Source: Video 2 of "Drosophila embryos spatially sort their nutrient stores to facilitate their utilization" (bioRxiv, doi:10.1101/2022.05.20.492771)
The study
The authors use live and fixed fluorescence imaging and electron microscopy to follow three maternal nutrient stores in Drosophila embryos: lipid droplets, yolk vesicles and glycogen granules. They compare wild type with mutants, including embryos lacking the lipid droplet protein Jabba.

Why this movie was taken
It is part of the wild-type description. A living wild-type embryo was injected with BODIPY 493/503, a dye that labels lipid droplets (greyscale, brighter means more dye signal). Single-panel confocal movie; the legend puts the plane at 40 µm below the subcortical plane, though the main text is inconsistent about the depths of Videos 1 and 2. Part of the embryo lies outside the frame. The printed label gives the developmental stage (Stage 2 in the first frame, Stage 4 in the last). Frames are 30 s apart, about 90 min in all; no clock is printed. Scale bar 100 µm. The paper does not explain the glow outside the embryo.

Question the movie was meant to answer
How are the labelled lipid droplets distributed at this depth, and does their distribution or movement change over the stages filmed?

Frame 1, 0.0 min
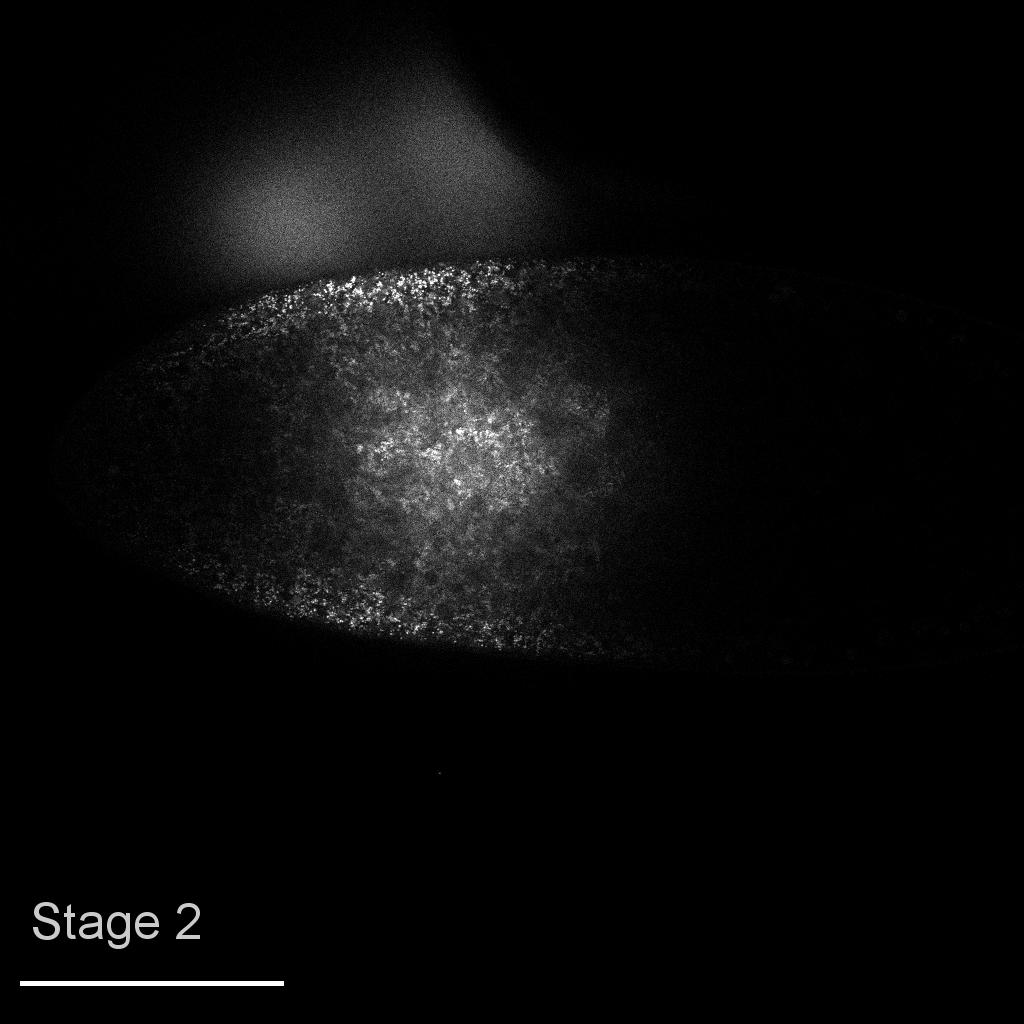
The early *Drosophila* embryo is a syncytium: nuclei divide in a shared cytoplasm, living on maternal stores of lipid droplets, yolk vesicles and glycogen. Each droplet is a core of neutral lipid, mainly triglyceride and sterol ester, enclosed by a phospholipid monolayer carrying proteins such as Jabba. In earlier work, droplets moved both ways along microtubules, driven by kinesin-1 and dynein, while actomyosin-driven cortical contractions during the nuclear cycles stirred the cytoplasm in bulk. This movie asks how droplets are distributed in a deep plane, and whether that changes as nuclei reach the surface and the syncytial blastoderm forms.

At Stage 2, nuclei are normally still mostly in the interior, though nothing here labels them. Droplets already populate the periphery, where BODIPY resolves dense bright puncta in a band roughly 15–20 µm deep along both flanks. The interior also holds labelled material, a hazier, clumped patch near the long axis; its dark gaps are probably yolk vesicles excluding droplets. The rest of the embryo, including the near pole, is almost dark, probably because injected dye has not spread that far, so dimness there cannot be read as absence of droplets. The central patch may likewise mark dye delivery as much as real enrichment. One frame cannot show movement.

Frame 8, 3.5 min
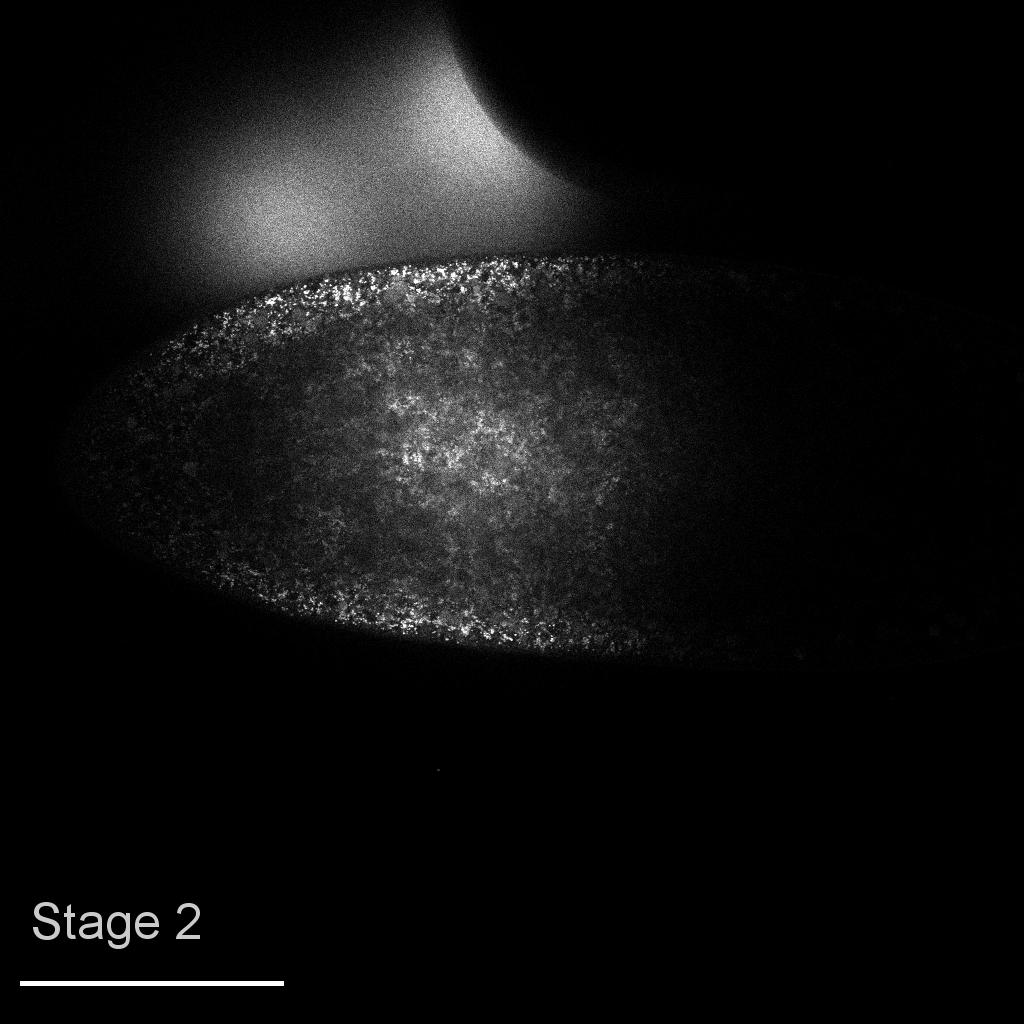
The embryo's cytoplasm has begun to flow away from the filmed pole, carrying labelled droplets with it. From about 1.5 min, droplet clusters along both flanks and in the interior near the pole slide together toward mid-embryo, by roughly 5 µm on one flank and 15 µm on the other by 3.5 min, while material near the axis farther from the pole moves less. This coherent drift suits bulk flow rather than motor-driven runs of single droplets, which 30 s sampling cannot judge. In other work, the cortex contracts toward mid-embryo in early cycles and drives a deep return stream along the axis toward the poles [PMC10645513]; actomyosin is unlabelled here, and no opposing stream is visible in this plane.

Labelled puncta nevertheless become detectable closer to the pole, against the flow. BODIPY reaching droplets already there probably explains this, which supports the earlier caution about reading darkness as absence, though droplets rising from another depth could add to it. The overall plan of peripheral band plus central pool persists.

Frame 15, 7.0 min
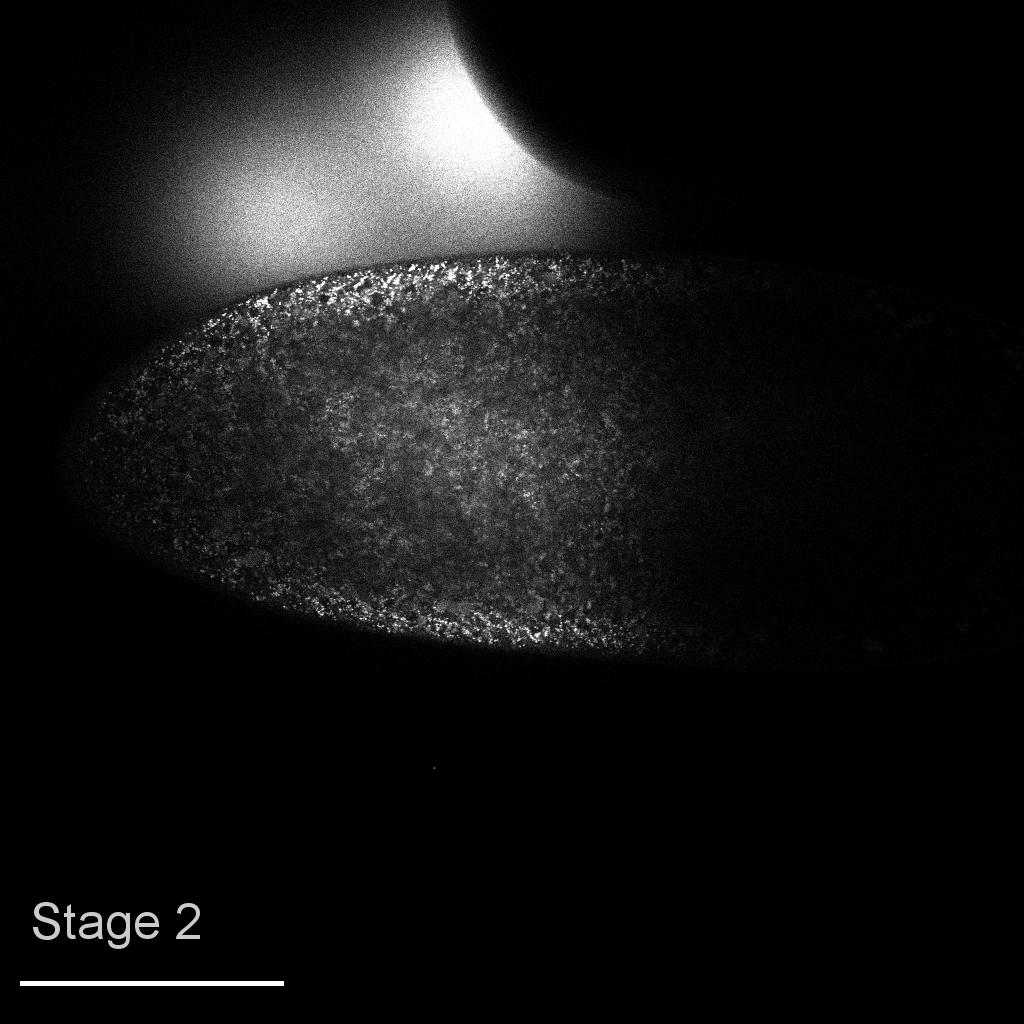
The first flow away from the pole peaks and dies out. Droplet clusters move fastest near 5 min, at roughly 0.1–0.15 µm/s, and travel about 13 µm along one flank and 27 µm along the other between 3.5 and 7 min, when motion almost stops. The flanks outpace the long axis, as expected if a contracting cortex drags the cytoplasm beneath it, although actomyosin is unlabelled.

The compact central patch loosens and fades during this flow. Faint label also spreads into the zone between patch and pole, and droplets around the pole become clearer. Because the visible contents move the other way, this poleward spread cannot be flow within the plane; BODIPY passing to more droplets, or labelled cytoplasm arriving from another depth, is likelier.

Beyond mid-embryo the interior stays dark, with little advance of its boundary; incomplete dye delivery or optical shading remains likelier than a true lack of droplets.

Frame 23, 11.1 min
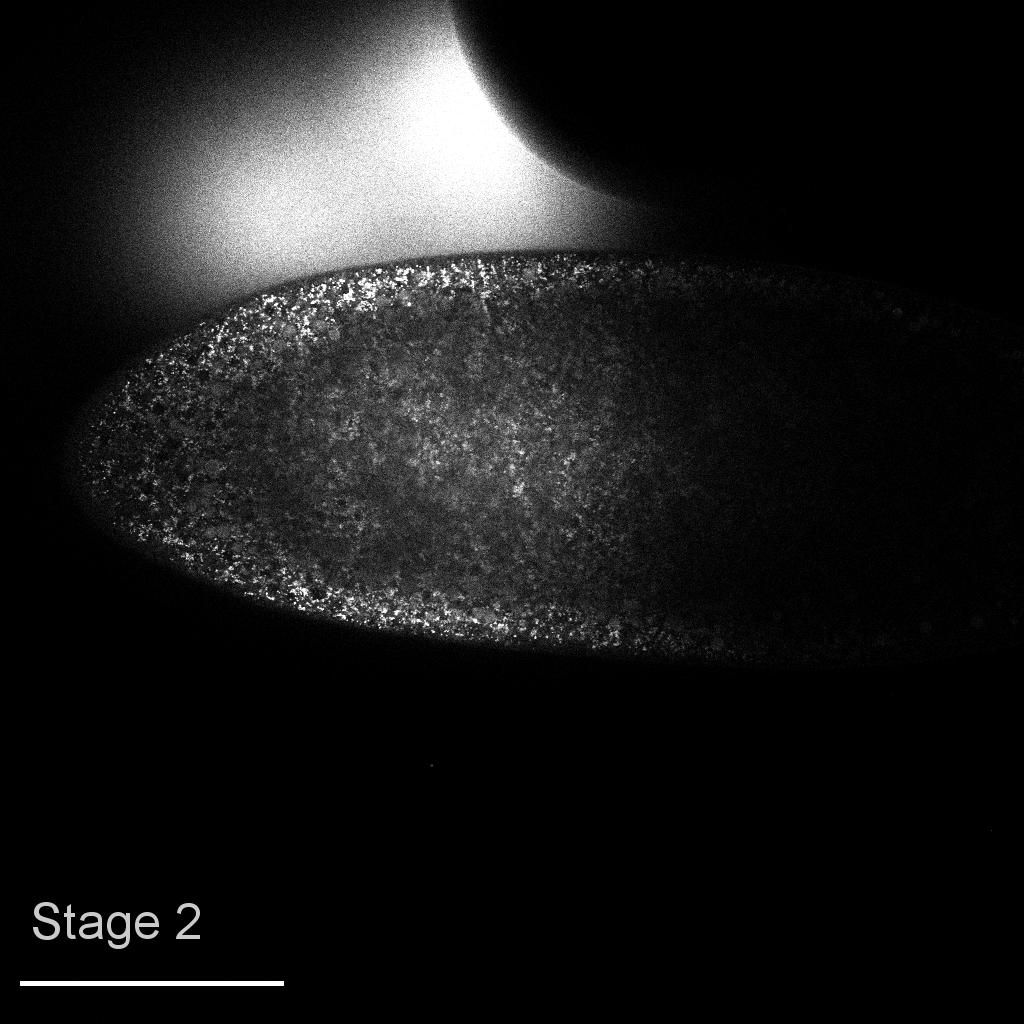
The embryo's cytoplasm rebounds toward the pole, more weakly than it left. From about 7.5 to 10.5 min droplets on both flanks and in the interior drift poleward together, by roughly 7 µm on one flank and 14 µm on the other, recovering about half of the earlier outward movement, then pause near 11 min. Outward flow followed by partial return suits a cortex that contracts and relaxes, with the nuclear cycle as the probable pacemaker, though neither is labelled.

During the rebound the peripheral band near the pole brightens and thickens until droplets fill a deep cap. Returning cytoplasm probably contributes to this, and so does continued BODIPY uptake, since faint puncta now appear along the flanks past mid-embryo. Single droplets cannot be followed between frames, so their own transport remains unknown.

Near the pole, droplets pack between larger rounded bodies, some dark and some faintly labelled; these are probably yolk vesicles sharing the peripheral cytoplasm.

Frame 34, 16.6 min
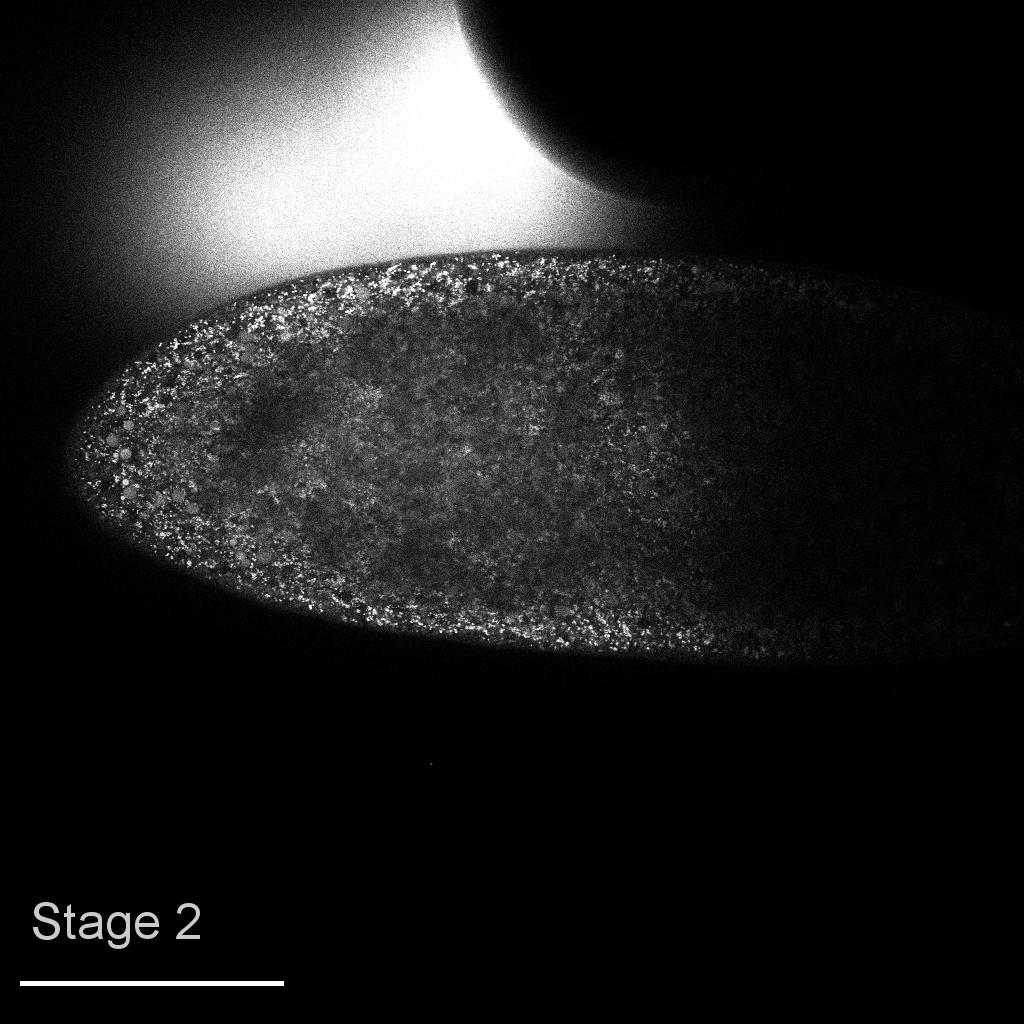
A stronger pulse drives the cytoplasm away from the pole and renews the droplets around it. From about 11 to 16.5 min the contents slide toward mid-embryo, by about 30 µm on one flank, 65 µm on the other and 20 µm near the axis, peaking near 13 min at about 0.13–0.28 µm/s. The peak comes some 8–8.5 min after the previous one, which suits contractions paced by preblastoderm cycles, known to last under ten minutes [PMC3616919], though nothing here marks the cycle.

The polar cap first dims, then from about 14 min refills more deeply although its contents keep leaving. Droplet-rich cytoplasm must therefore be arriving from another depth, as a deep poleward stream turning outward at the pole would supply, with dye uptake adding to it.

A weakly labelled pocket, about 30–40 µm wide, appears inside the cap at 14–14.6 min and darkens. It is probably poorly stained or droplet-poor cytoplasm brought in by the flow; a local yolk or nuclear domain is also possible. Rounded, faintly labelled bodies about 4–6 µm across, probably yolk vesicles, are clearer among the polar droplets.

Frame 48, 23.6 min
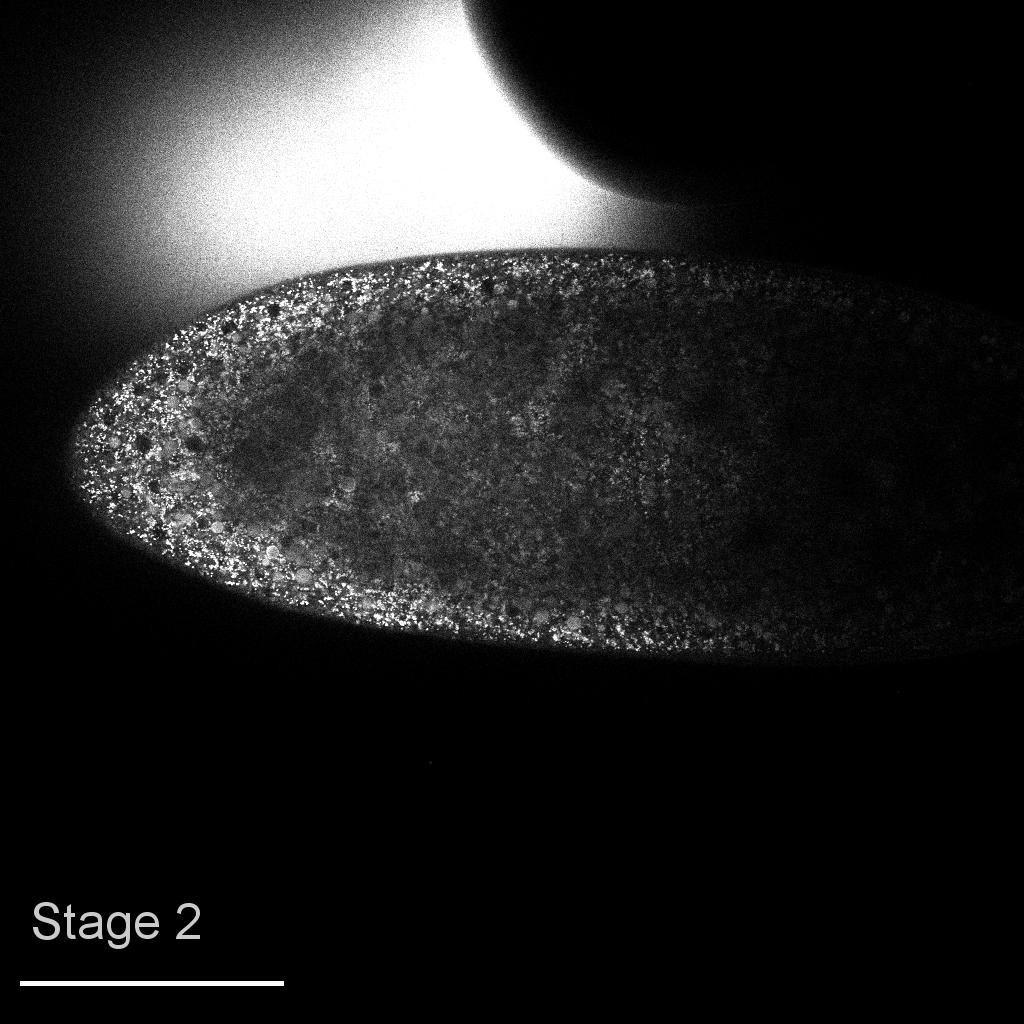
The embryo keeps rocking its cytoplasm, and the net effect is a sharper separation between a droplet-rich periphery and a droplet-poor interior. From about 17 to 20.5 min the contents rebound poleward by roughly 6–12 µm, then from 21 min flow away again, by about 13 µm on one flank and nearly 30 µm on the other by 23.6 min, while the axis farther from the pole stays almost still. This third outward pulse peaks near 22 min, about 9 min after the second, so the rhythm of the early cycles continues. The weakly labelled pocket rides along, edging poleward by about 5 µm near 19 min and slipping back about 10 µm between 21 and 22.6 min; because it moves as a unit, it is probably a coherent cytoplasmic domain.

The polar cap packs into a dense layer roughly 50 µm deep even as its contents are carried off, so it is probably refilled from another depth, though continued BODIPY uptake may exaggerate the contrast. By 23.6 min, dark round bodies about 5 µm across stand out among the peripheral droplets. They are probably unlabelled yolk vesicles; nuclei, which also exclude droplets, are possible but unmarked. Faint droplets now extend farther along the flanks past mid-embryo.

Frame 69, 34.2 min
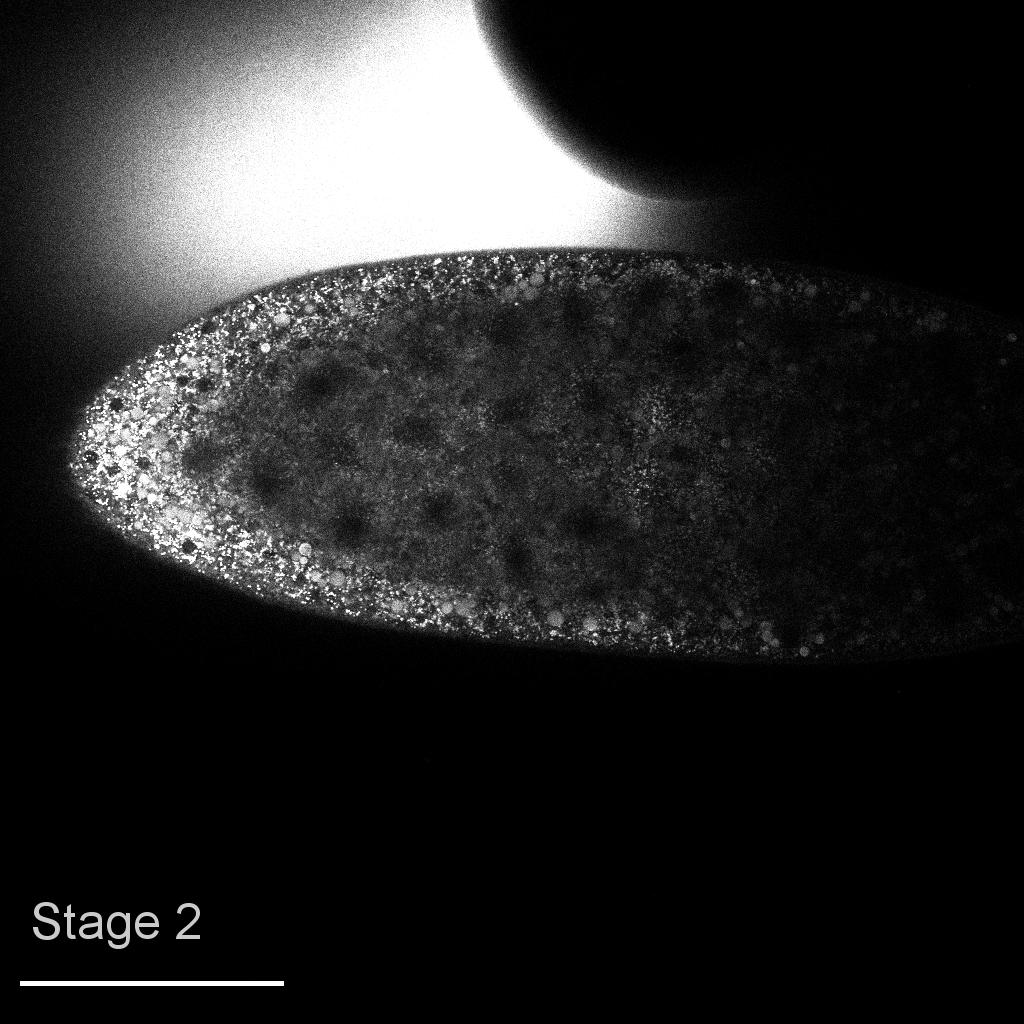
The nuclei, each with its own island of cytoplasm, are probably now entering this plane on their way out to the cortex, pushing droplets and yolk aside. From about 29 min, and plainly by 30.7 min, dark domains about 10 µm across, spaced roughly 30–40 µm apart, appear through the interior. Several hold position to 34.2 min, some widening to 15–20 µm with diffuse edges, while others emerge closer to the pole. Regular spacing and soft borders suit energids, whose centrosomal microtubule asters organise the surrounding cytoplasm and space nuclei apart in other work, although neither nuclei nor microtubules are labelled here.

This makes the sharply bounded 5 µm bodies noted at 23.6 min more likely yolk vesicles than nuclei. The outward flow lasts until about 26 min, and only small pulses follow. By 25 min the weak pocket loses its outline while a darker zone appears nearer the pole; since the surrounding contents are still moving away from the pole, the pocket itself probably did not move there.

The peripheral store stays in place: the polar cap brightens into a dense layer of droplets and faintly labelled yolk vesicles, through packing, continued BODIPY uptake, or both.

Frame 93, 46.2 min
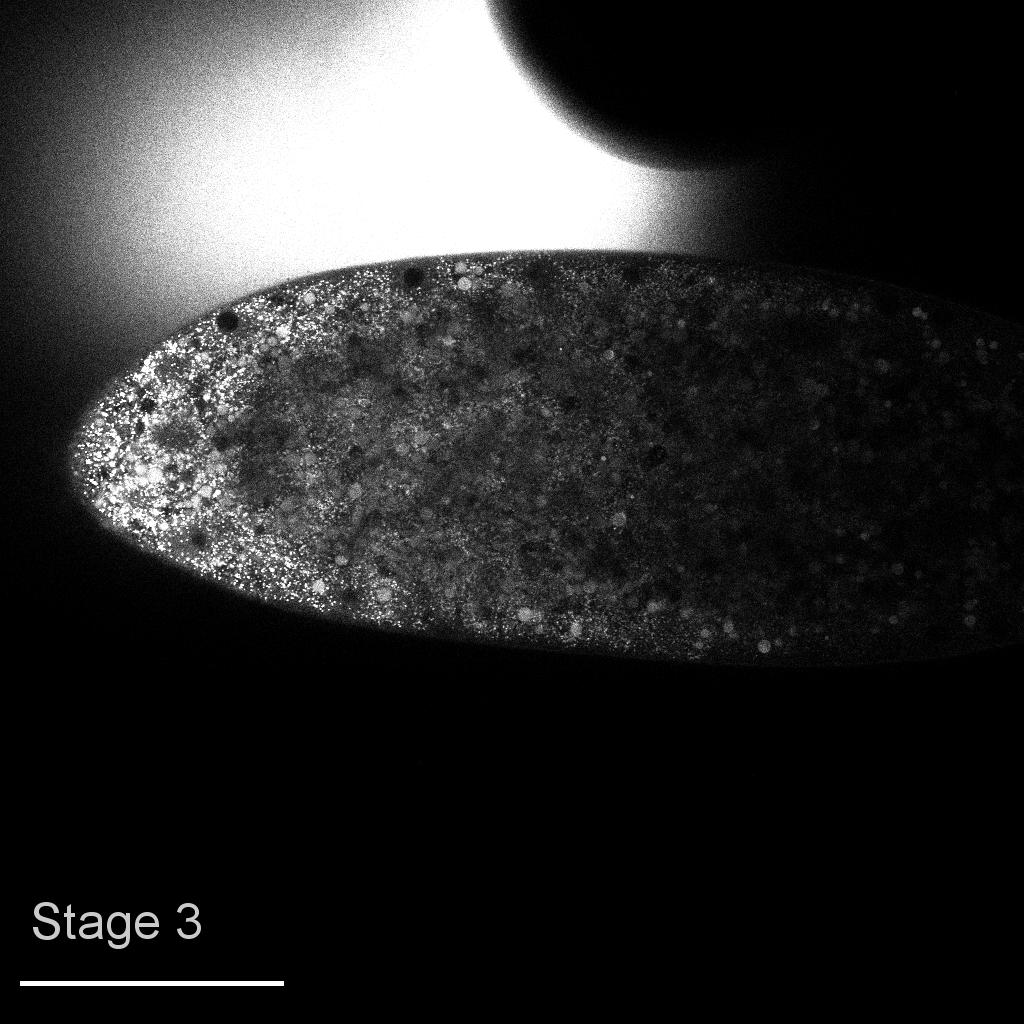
The nuclei are probably dividing and settling at the cortex while the space behind them fills with droplets and yolk. At 36–38 min one interior domain stretches to roughly twice as long as wide, as expected if daughter nuclei and their asters were separating, and most domains fade by about 40 min. Between 40 and 41.5 min the whole cytoplasm jolts poleward, by about 11–13 µm on both flanks, just as the domains vanish and the label passes to Stage 3. Such timing suits a mitosis-linked release of cortical tension, though no marker tests it.

Directly after the jolt, faintly labelled yolk vesicles and loose droplet clusters occupy more of the interior, and the flank band loses its sharp inner edge; vertical flow could contribute to this sudden change.

From about 42 min, smooth dark bodies about 8 µm across appear in single file 7–8 µm beneath the surface of one flank, tens of micrometres apart. Their even depth and matching size make newly arrived cortical nuclei likelier than unlabelled yolk vesicles, although chromatin is unmarked. The polar cap stays richest in droplets.

